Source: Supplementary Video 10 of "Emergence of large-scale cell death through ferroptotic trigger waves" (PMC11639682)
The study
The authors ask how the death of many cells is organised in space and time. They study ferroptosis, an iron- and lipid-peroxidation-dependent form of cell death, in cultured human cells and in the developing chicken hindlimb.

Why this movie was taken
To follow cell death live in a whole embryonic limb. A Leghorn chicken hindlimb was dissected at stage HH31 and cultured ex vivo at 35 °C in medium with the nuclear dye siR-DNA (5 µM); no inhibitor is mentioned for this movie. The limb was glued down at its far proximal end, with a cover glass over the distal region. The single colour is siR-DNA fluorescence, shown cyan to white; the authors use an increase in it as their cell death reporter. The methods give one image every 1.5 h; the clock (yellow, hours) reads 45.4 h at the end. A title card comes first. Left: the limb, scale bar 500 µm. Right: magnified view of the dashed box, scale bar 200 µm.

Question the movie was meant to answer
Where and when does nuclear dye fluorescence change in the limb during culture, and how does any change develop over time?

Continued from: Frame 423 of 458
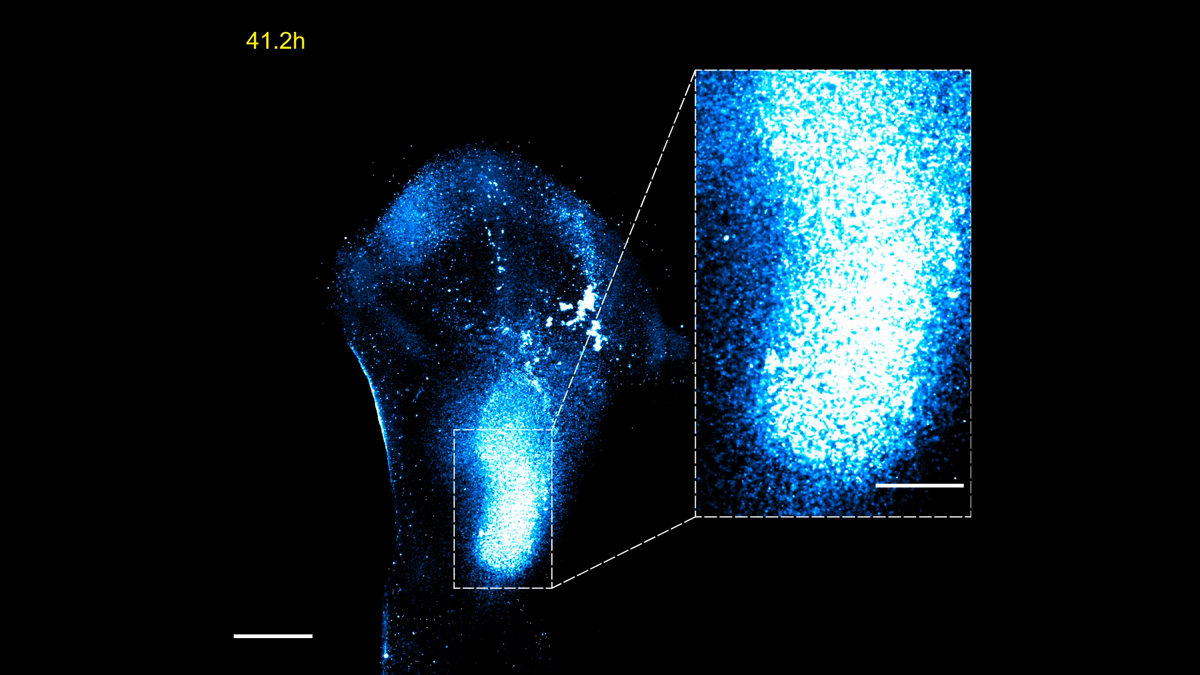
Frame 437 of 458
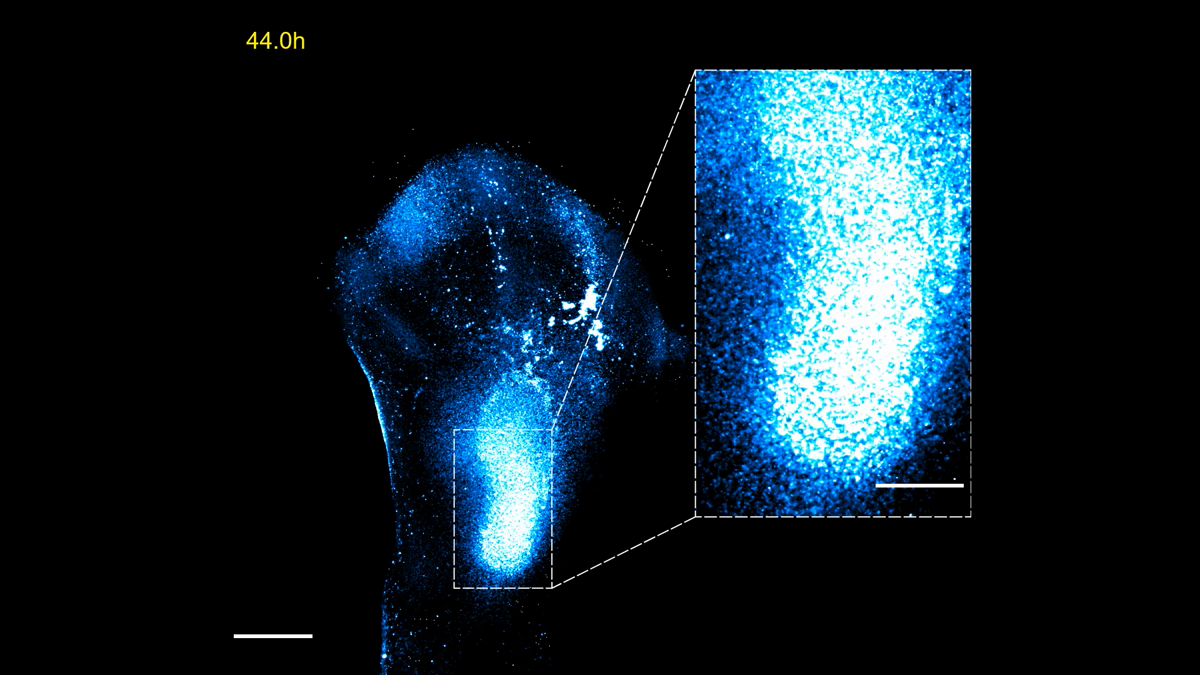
The shank column stays bounded at both ends by 44.0 h, and its cells gain no further siR-DNA. Its proximal end stays in place within about 10 µm, with the fringe beyond still faint, so the stall there now spans about 12 h. Distally, labelling dims a little more and the strong edge draws back by another 20 µm. The rounded distal outline persists through two further time points, which makes a passing focus change less likely and favours loss of DNA or dye from dead cells.

The tissue around the column may be contracting, as bright spots on its two flanks come closer by roughly 20 µm. Dead tissue could be shrinking as its cells lose volume, although a small tilt would look similar. Even so, faint labelling moves about 20 µm outward on the distal flank facing away from the presumed first digit, so a few cells there still seem to be joining.

A lasting proximal limit therefore looks more likely than a pause, but resistant cells and better-supplied cells remain indistinguishable without a ferroptosis inhibitor. The foot-plate clump likewise recruits no visible neighbours.

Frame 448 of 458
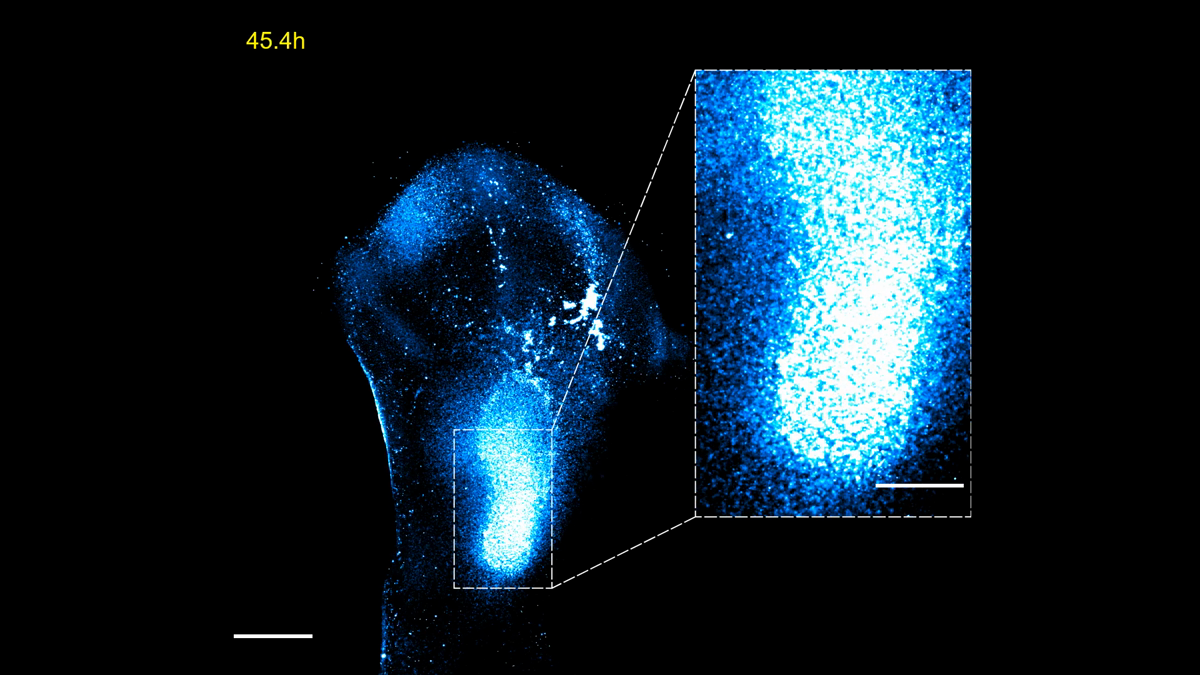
The shank column ends the recording as a block of probably dead cells, with no clear recruitment at either end by 45.4 h. Its rounded proximal end holds within about 10 µm and the fringe beyond stays faint, so the stall now spans nearly 14 h. siR-DNA no longer rises in the core and keeps dimming distally. The flank spots come another 10 µm closer, about 50 µm since 38.5 h, which supports shrinkage of dead tissue, though tilt is not excluded. Faint labelling still widens on the distal flank facing away from the presumed first digit, and the foot-plate patch on that side is at its brightest, so the limb has not reached a steady state.

Across the movie, death did spread proximally along the shank, at a near-steady 1-1.5 µm per minute for several hours, with axial cells ahead of their neighbours, and then almost stopped. That fits peroxidation passing between cells until it meets more resistant ones, as well as staggered failure of a poorly supplied core. The dye alone cannot establish ferroptosis. The foot-plate clump remained confined, so dying cells alone were not enough to start visible spread.

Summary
A dissected hindlimb loses its circulation, so its cells depend on diffusion from the medium. siR-DNA brightening marks probable death but not its route. In ferroptosis, iron-driven lipid peroxidation ruptures membranes and can pass to neighbours.

At the start only scattered nuclei, a central foot-plate file and the limb margin were bright. From 2.7 to 12.4 h, regularly spaced, dim nuclei appeared centrally and into the shank, perhaps a surface layer loading dye. A foot-plate clump brightened mainly at 12.4-15.1 h, then stayed confined and slowly thinned.

At 19.2-20.6 h, dense, irregular nuclei brightened almost together along some 500 µm of the distal shank. Labelling then spread proximally at a near-steady 1-1.5 µm per minute until about 26-28 h, with a narrow axial strip leading and neighbours filling in; strong labelling also widened and extended distally. By 31.6 h there was one round-ended column. Its proximal end gained little more up to 45.4 h, though cells behind it brightened until about 38.5 h, a distal flank kept widening slowly, and a foot-plate patch brightened to the end. Peroxidation spreading into resistant cells fits, as does staggered failure of a poorly supplied core.

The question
Partly answered. Where and when are clear: the main change lies along the central shank, beginning at 19.2-20.6 h (frame 252), spreading proximally through about 28 h (frames 285-324), and halted proximally from 31.6 h (frames 339-448). Nearly stationary landmark cells show new nuclei being labelled, not tissue sliding. How it develops is partly clear: the faint front moved without fading at a roughly constant pace for about 6 h, as a trigger wave should, but four to five times slower than in cultured RPE-1 cells and over well under a millimetre. A second limb in this study behaved alike: its shank front started near 20 h, ran at almost 2 µm per minute and slowed after about 26 h. The title card (frame 1) names ferroptosis, but with no inhibitor or lipid-peroxidation reporter this movie cannot show that the death is ferroptotic. The dye itself may add stress: at 5 µM it raised DNA damage in cultured human cells (PMC5962532).

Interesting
1. The column stopped at a rounded proximal end for nearly 14 h. A tissue boundary, stronger GPX4 or glutathione defence, or better supply could set this limit. I am confident of the stall, not its cause or the tissue; a review describes ferroptotic limb muscle remodelling in birds (PMC13578633), but a cartilage rod is also possible. Section the limb, stain for muscle, cartilage, GPX4 and oxidised lipid, and repeat with ferrostatin-1 or altered oxygen.

2. The foot-plate clump brightened within hours yet recruited no obvious neighbours; a nearby arc brightened along its whole length at once, not outward from the clump. Dying cells may need primed neighbours, or this may be another death route. Confinement is well supported; the route is unknown. Compare cleaved caspase-3 with 4-HNE staining, and test caspase and ferroptosis inhibitors separately.

3. Regular, dim nuclei labelled hours before the dense tongue, over some of the same territory. They could be living surface cells loading dye, or cells stressed early. I favour loading, with low confidence. Add a membrane-impermeant death dye and image in depth, to see whether these cells are intact and lie above the tongue.

